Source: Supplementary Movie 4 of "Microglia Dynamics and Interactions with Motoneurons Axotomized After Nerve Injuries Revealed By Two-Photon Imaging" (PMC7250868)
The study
The authors cut the sciatic nerve on one side in adult mice, later prepare 350 µm-thick living spinal cord slices, and film microglia in the ventral horn by two-photon microscopy, to learn how they behave near motoneurons whose axons were cut.

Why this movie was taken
It is a close view of a microglial cell, from the part of the study on slices made 3 days after the nerve cut. The caption does not state the side; the text places it with microglia on the injured side. Microglia express GFP from the Cx3cr1 locus, shown in white; unlabelled tissue is black, and motoneurons are not shown. Stacks were taken with 1.5 µm steps, generally at least 50 µm below the cut surface, and appear here as a single-panel 3D or projected view. One frame every 35 s, about 26 min in total. There is no printed clock, and the scale label is too small to read.

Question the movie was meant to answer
What do the cell body, its processes and anything visible within them do over time?

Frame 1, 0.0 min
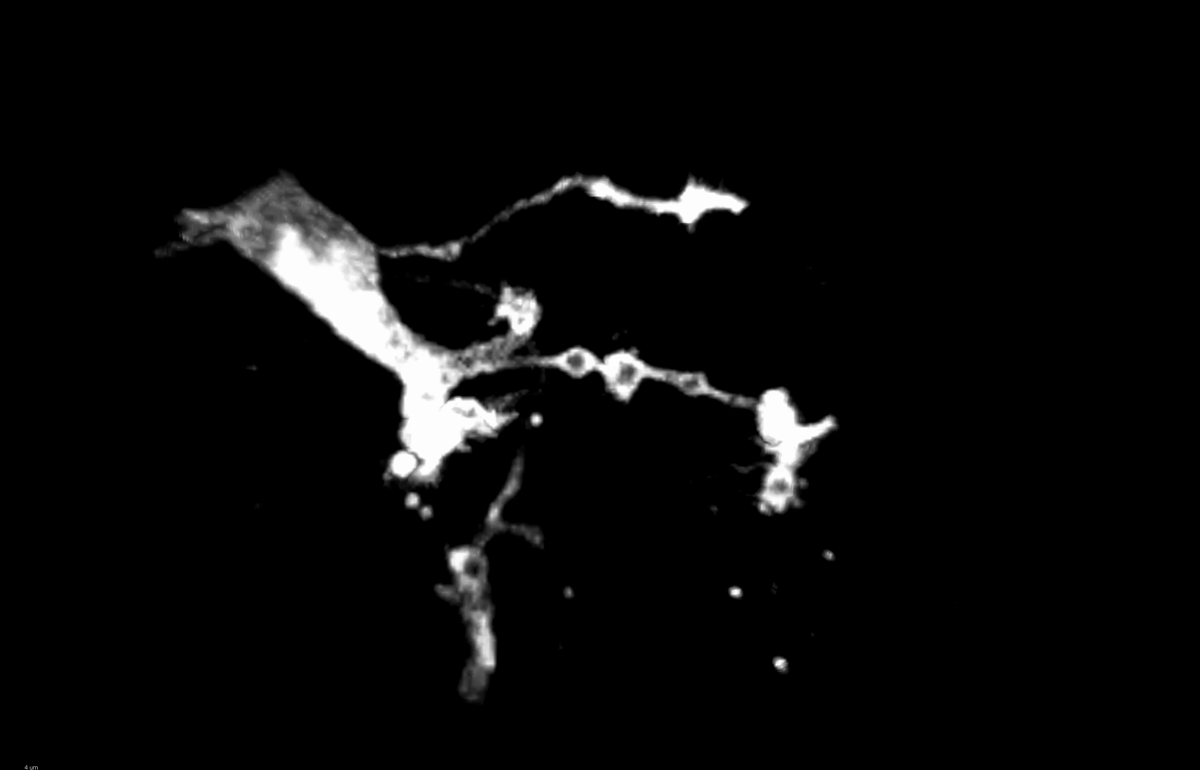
Microglia are the spinal cord's resident macrophages. They sample tissue by extending and withdrawing actin-driven processes, steered largely by purines such as ATP, and engulf material in phagocytic cups that close into phagosomes. In other work, motoneurons whose axons are cut release signals, including CSF1, that make nearby microglia divide, gather around the cell bodies and change shape. Here, three days after the injury, the question is how one such cell moves its body and processes and what it carries inside them.

GFP from the Cx3cr1 locus fills the cytosol, so membrane-bound compartments that exclude it appear as dark holes. The cell looks activated: instead of a small soma with fine, even branching, it has a long, polarized body tapering into a thick trunk that gives rise to a few unequal processes. One slender process carries a row of swellings, each a cytoplasmic rim around a GFP-free core, and similar cores lie in its far ending and in the lower branch. These are probably vacuoles or phagosomes, though their contents are unlabelled and one frame cannot show uptake or transport. Several endings are broad and ruffled, perhaps probing or engulfing. Round GFP-positive bodies beside the trunk could be shed fragments or tips of processes too thin to resolve; the lower branch may likewise connect through a dim stretch.

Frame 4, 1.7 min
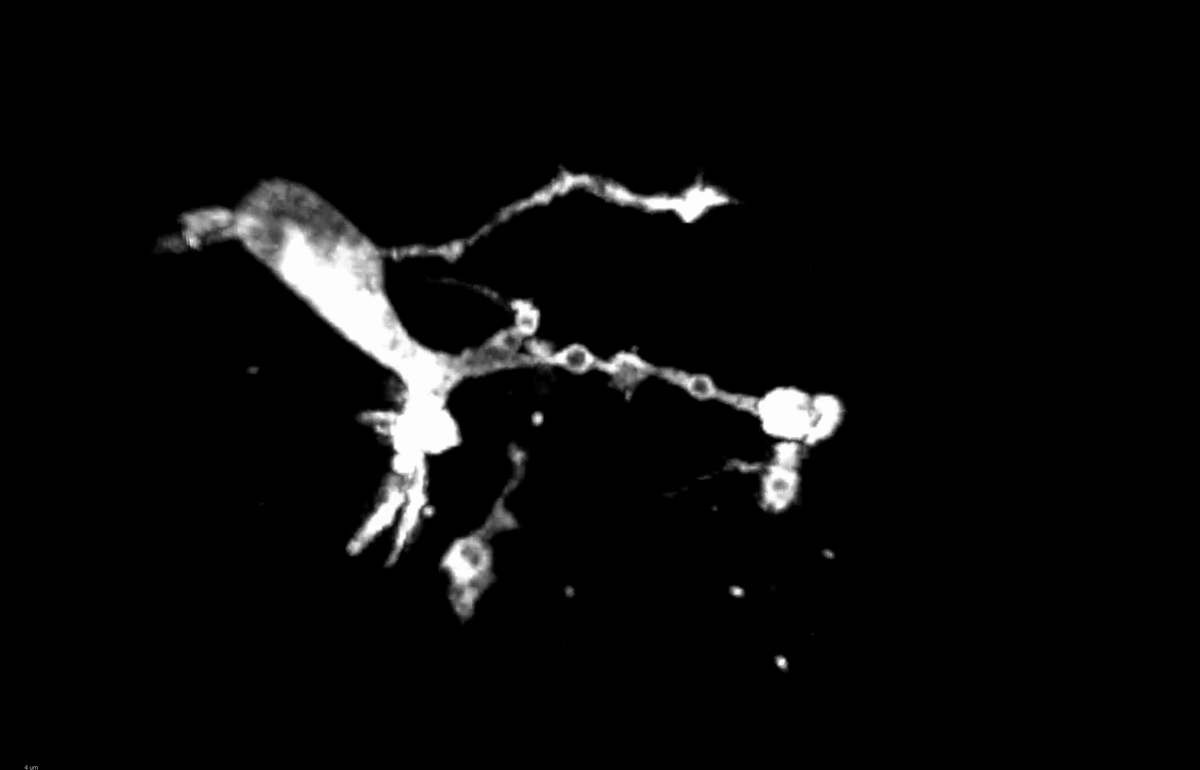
The cell is rebuilding its endings within single 35-s intervals while its body and main trunk stay anchored, so the probing is local, not migration. The trunk's end throws out a broad, hollow-looking sheet by 0.6 min along with a long side projection. Both are gone by 1.2 min, replaced by one and then two fingers. This probably reflects a switch from branched-actin sheets to bundled-actin fingers. The beaded process's far ending opens into a cup-like shape, then becomes a compact mass beside a smaller ring. That fits a ruffle or phagocytic cup folding over, but no cargo is visible, so uptake is unproven.

The lower branch withdraws its tail steadily, and its cytoplasm gathers around the retained vacuole, probably by actomyosin contraction. Along the beaded process the first vacuole stays put, the third rounds up and shifts slightly outward, and the second loses its clear core.

The small round bodies hold still as the sheet passes over them and reappear afterwards, which favours fragments over process tips and shows that this contact did not clear them.

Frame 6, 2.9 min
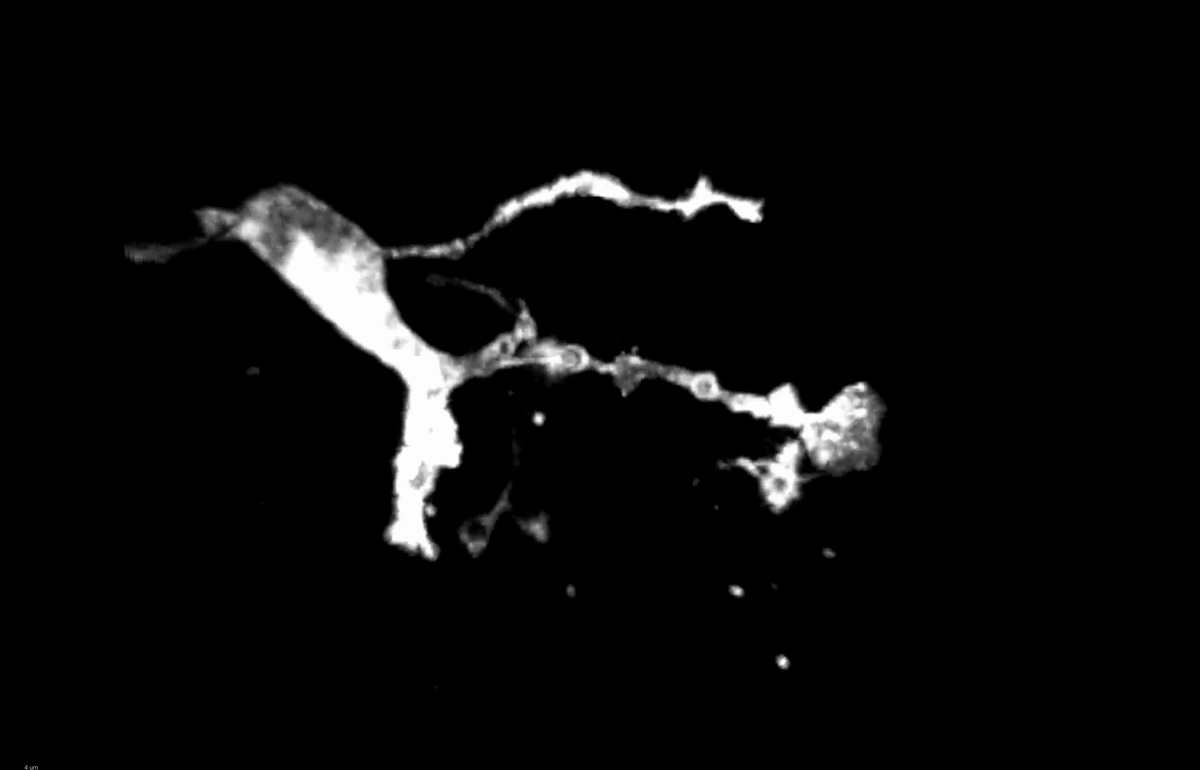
The microglial cell is redistributing cytoplasm among its endings while its body stays put. The trunk's two fingers give way by 2.3 min to a blunt column with one side spike, then to a single thick process with a flared foot, so exploratory fingers are replaced by a more substantial extension. The beaded process's compact far mass spreads outward into a broad, thin sheet, probably by branched-actin assembly. That reopening favours a ruffle over a cup that had sealed.

The lower branch thins to a thread with two small endings and draws its vacuole about one vacuole width toward the shaft, the first clear inward movement of a compartment; retraction of the branch is enough to explain it. The vacuole's GFP rim fades, so the earlier gathering of cytoplasm there was transient. The stem reaches toward the beaded process's base at 2.3 min, suggesting a connection through which cytoplasm drains back, though movement out of the imaged depth could also dim it.

Along the beaded process, the third vacuole creeps slightly outward, while the first loses contrast as a swelling appears beside it; overlap or shrinkage could explain this. No vacuole in this shaft moves toward the soma.

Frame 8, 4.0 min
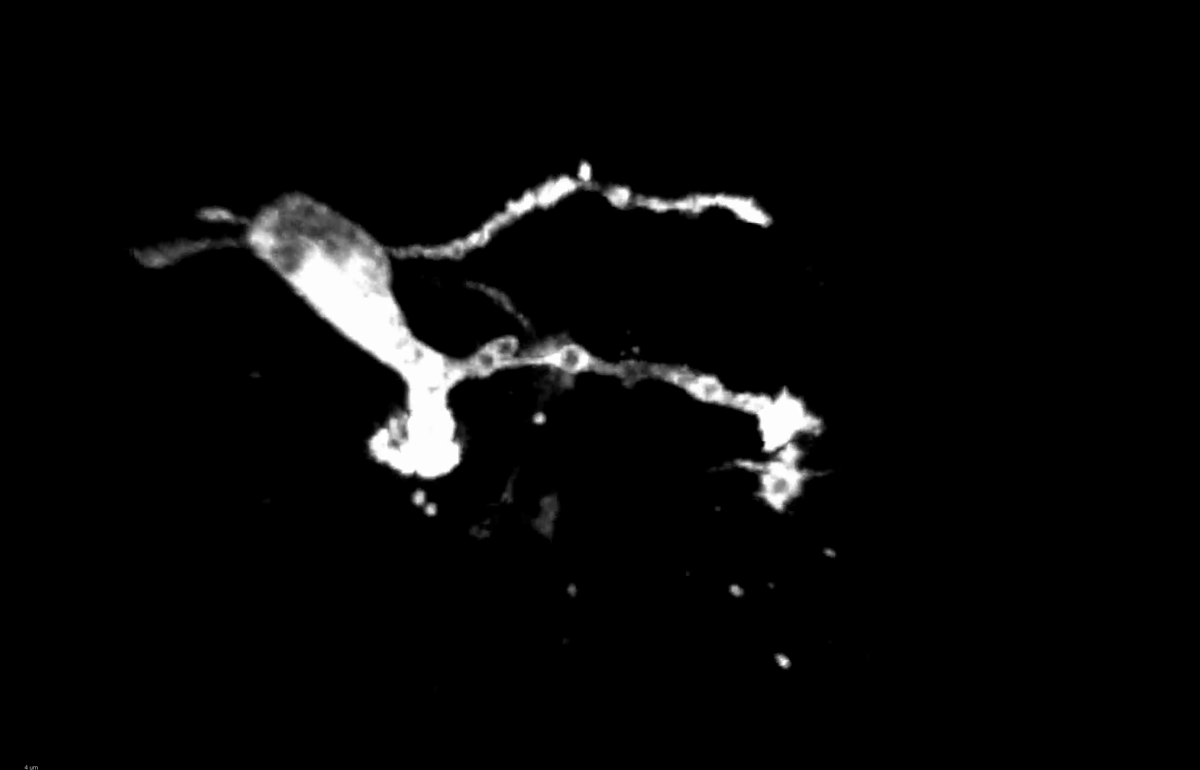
The microglial cell has switched from extension to retraction at both of its most active endings, while the trunk's base stays put. The trunk's thick process bends, opens GFP-poor gaps and tapers by 3.5 min, then shortens by 4.0 min into a bulb with a curled side flap. Actomyosin contraction with loss of tip adhesion probably drives this. The gaps could be folds or macropinocytic cups, but no cargo or closure is visible. Withdrawal exposes two round bodies just beyond the tip, so they again survive contact.

The beaded process's sheet collapses first into a small ring, then merges with the neighbouring mass, further supporting a transient ruffle. Nearby, the small ringed ending keeps its vacuole and fine filopodia.

The first vacuole on the beaded process is distinct again, so its earlier loss of contrast reflected overlap or focus rather than lasting shrinkage. Near this process's base, a side spur shortens and now shows two vacuoles; the outer one was probably carried inward with the retracting cytoplasm. The lower branch has almost faded.

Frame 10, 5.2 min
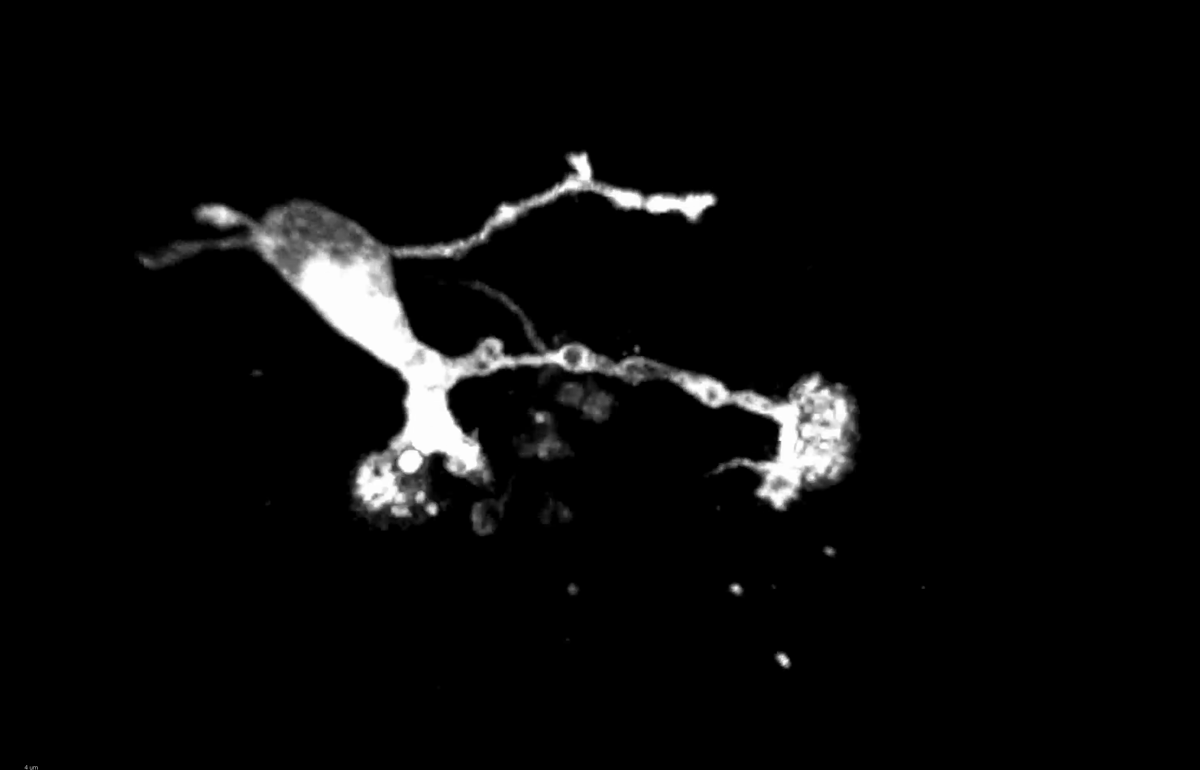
The microglial cell reverses from retraction to rapid spreading at its two most active endings, which first compact further by 4.6 min and then open within the same 35-s interval. The beaded process's tight mass becomes a broad, frilled sheet full of GFP-poor pockets, while the trunk's bulb forks and one arm spreads into a similar granular sheet. Branched-actin assembly probably drives both, with the pockets being folds, gaps or macropinocytic cups. Their synchrony hints at a shared trigger, perhaps a purine signal, but could be chance: at 2.9 min the beaded process opened its sheet alone.

The trunk's sheet spreads over the two round bodies, which remain distinguishable, so uptake is not shown. A larger GFP-rich sphere within it lies where a sphere sat against the trunk's tip in the first frames, so it is a discrete body that the sheet now covers, perhaps a shed fragment or rounded bleb.

Spreading is not cell-wide: the slender upper process keeps shortening at its tip while its side spur grows and splits. The first and third vacuoles stay put, so cargo transport along this shaft remains unseen. Dim patches beneath the beaded process change within each interval, more like moving membrane than static debris.

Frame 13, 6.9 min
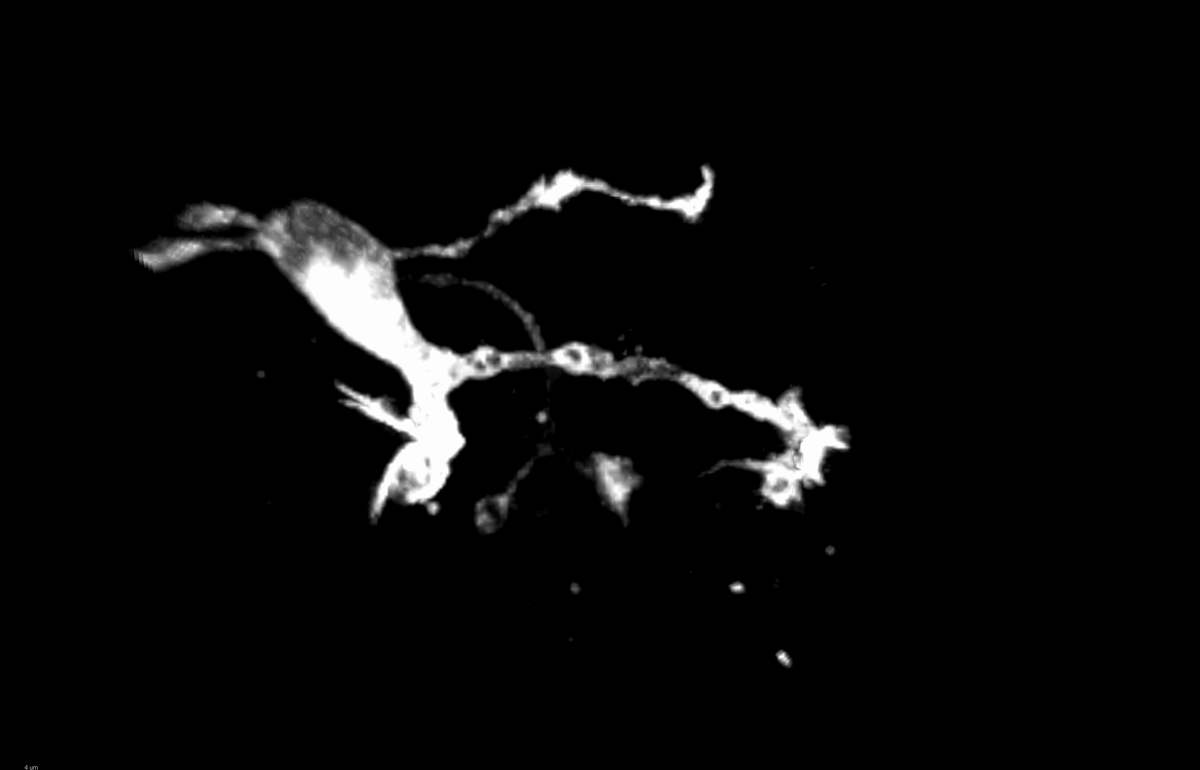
The microglial cell again dismantles its sheets and reuses the cytoplasm for different endings. The trunk's sheet collapses into two arms by 5.8 min, then one blunt column, before throwing out side spikes and a curled, cup-like end at 6.9 min. The large sphere stands clear at the same spot beside the column at 6.4 min, having kept its place through the sheet's spread and collapse. The curled end now covers that site and one small round body; this could be overlap or early engulfment.

The beaded process's sheet condenses, then becomes angular and lobed, probably as actomyosin contraction outpaces actin assembly. Near its base, the spur flattens into the shaft and brings both vacuoles alongside each other, a short movement rather than long-range transport.

A faint thread now appears to link the lower branch to the beaded process, while the dim patches give way to one brighter, pointed ending, supporting mobile processes rather than debris.

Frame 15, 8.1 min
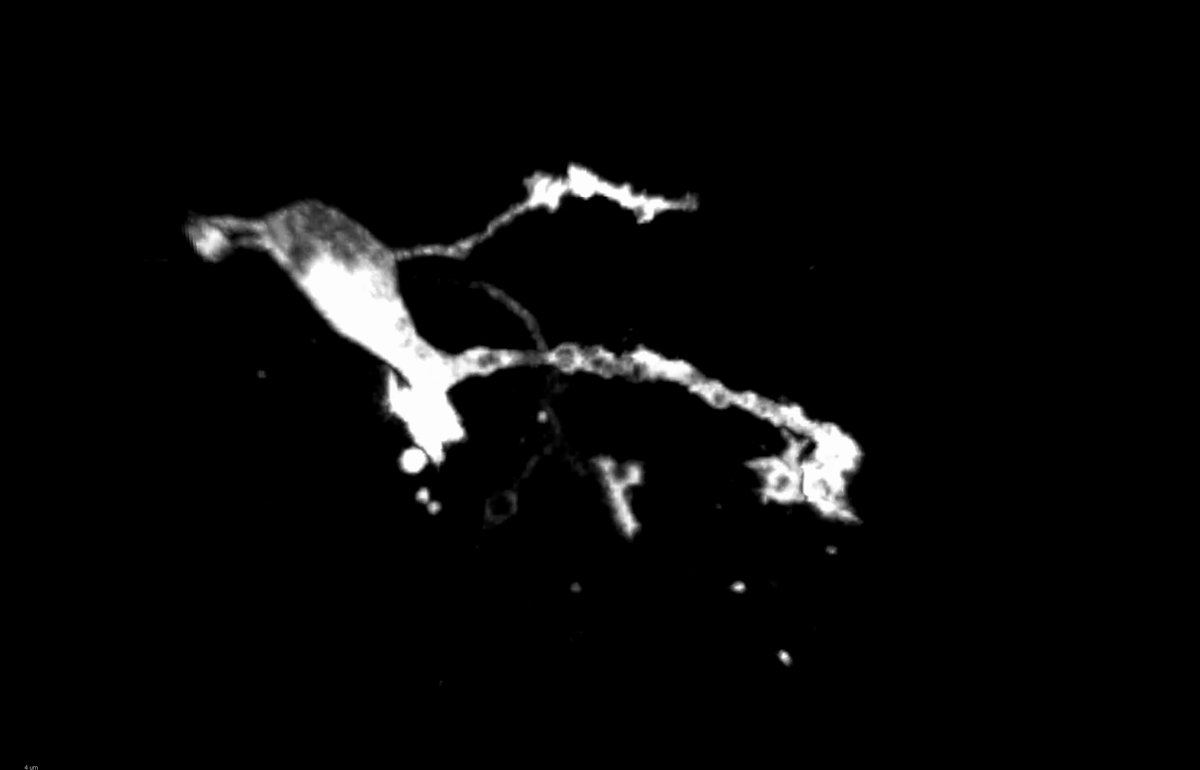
The microglial cell pulls back after a brief extension and leaves its target behind. By 7.5 min the trunk's curled end has become side sheets and a long finger passing the small bodies, but by 8.1 min all of this has collapsed into a blunt stub. The large sphere and both small bodies remain outside it, so the possible early engulfment at 6.9 min was overlap or a failed attempt.

The beaded process's ending thins into an arched sheet, then folds into a thick hook around a new GFP-free core. This could be a closing macropinosome or phagosome, or only a fold; persistence would help decide. Thickening appears midway along this process and extends outward, suggesting cytoplasmic flow, while its outer vacuole barely moves.

At the opposite pole, two short processes converge and shorten into a bulb. The lower endings now seem to share a forked thread, which lines up with the dim arc from the cell body; it may pass behind the beaded process rather than join it, as I suggested.

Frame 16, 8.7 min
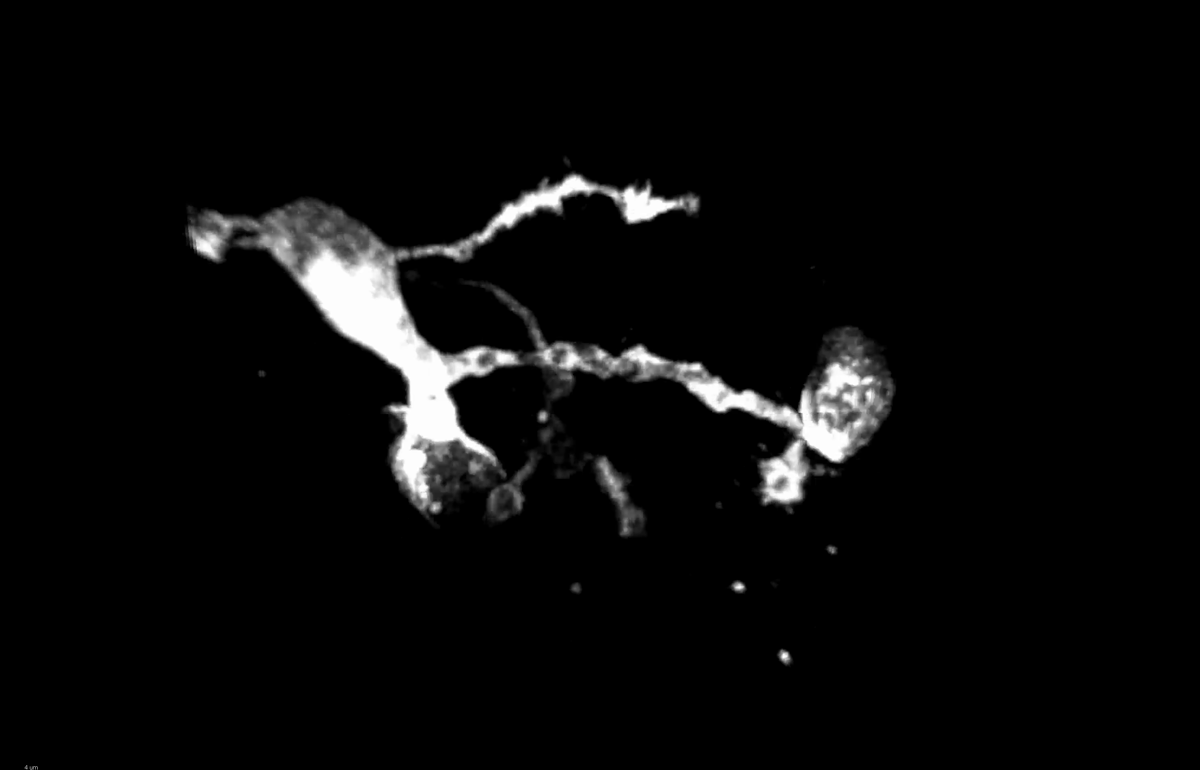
The microglial cell swings back to spreading at its two most active endings within one interval, as it did about 3.5 min earlier. A shared trigger or a contraction-spreading rhythm is possible, though the lone sheet at 2.9 min shows that the endings need not move together. The beaded process's hook unfolds into a large, mottled oval dome, probably a thin, ruffled sheet driven by branched actin. The GFP-free core inside the hook is gone, so it was more likely a fold than a sealed compartment. The neighbouring ringed ending keeps its vacuole while shortening its spikes.

The trunk's stub flares into a bell-shaped sheet with a thick rim and GFP-poor interior, covering the large sphere and both small bodies. Bright spots still mark their positions, so this resembles a phagocytic cup but could be overlap.

In the beaded shaft, the two vacuoles brought in by the spur, touching at 8.1 min, now appear as one core, through fusion or overlap. The first vacuole has begun to shift toward the soma. The thickening moves farther outward and partly masks the outer vacuole, so cytoplasm and cargo travel in opposite directions. The upper process divides its cytoplasm between a swelling shifted toward the soma and a spiky one near the tip. The lower endings remodel too, one losing its fork as its ringed neighbour regains GFP.

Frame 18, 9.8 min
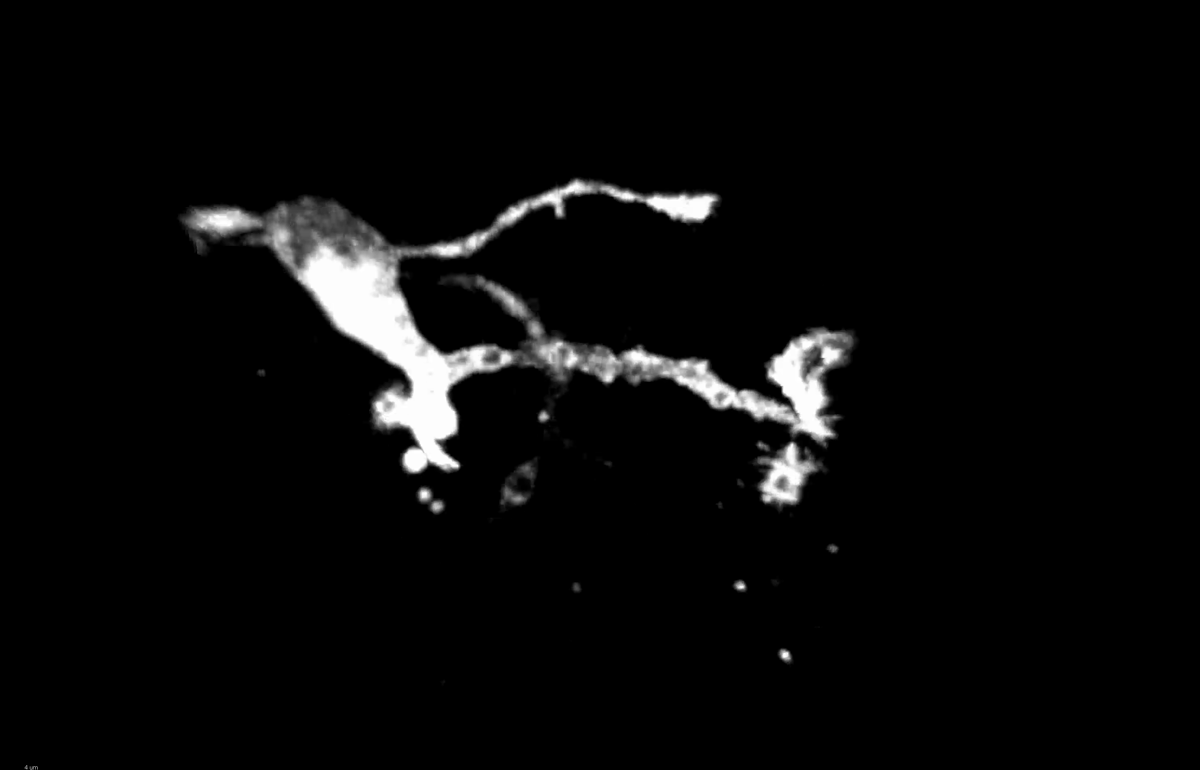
The microglial cell collapses both large sheets within one interval, again in step, but the two endings then diverge. By 9.2 min the beaded process's dome is a dense knob, which reopens by 9.8 min as a curled cup with a GFP-poor hollow. The trunk's bell becomes a stub with one long finger past the bodies, which then shortens to a prong. Shared contraction may therefore trigger collapse, while local actin assembly probably sets what follows.

The large sphere and both small bodies reappear in place, so the bell did not internalize them. A new lobe with a GFP-free core beside the trunk could be a vacuole or another fold.

One lower ending withdraws completely and the neighbouring lower vacuole is drawn toward the shaft as the dim arc from the cell body thickens. Cytoplasm may be draining back along the arc, which strengthens the view that it supplies the lower branch. The upper process gathers cytoplasm into its tip, and the opposite pole's bulb stretches outward. The outer vacuole in the beaded shaft is clear again, essentially unmoved, while the swollen arc partly hides the first vacuole. The ringed ending keeps its core while sprouting more spikes.

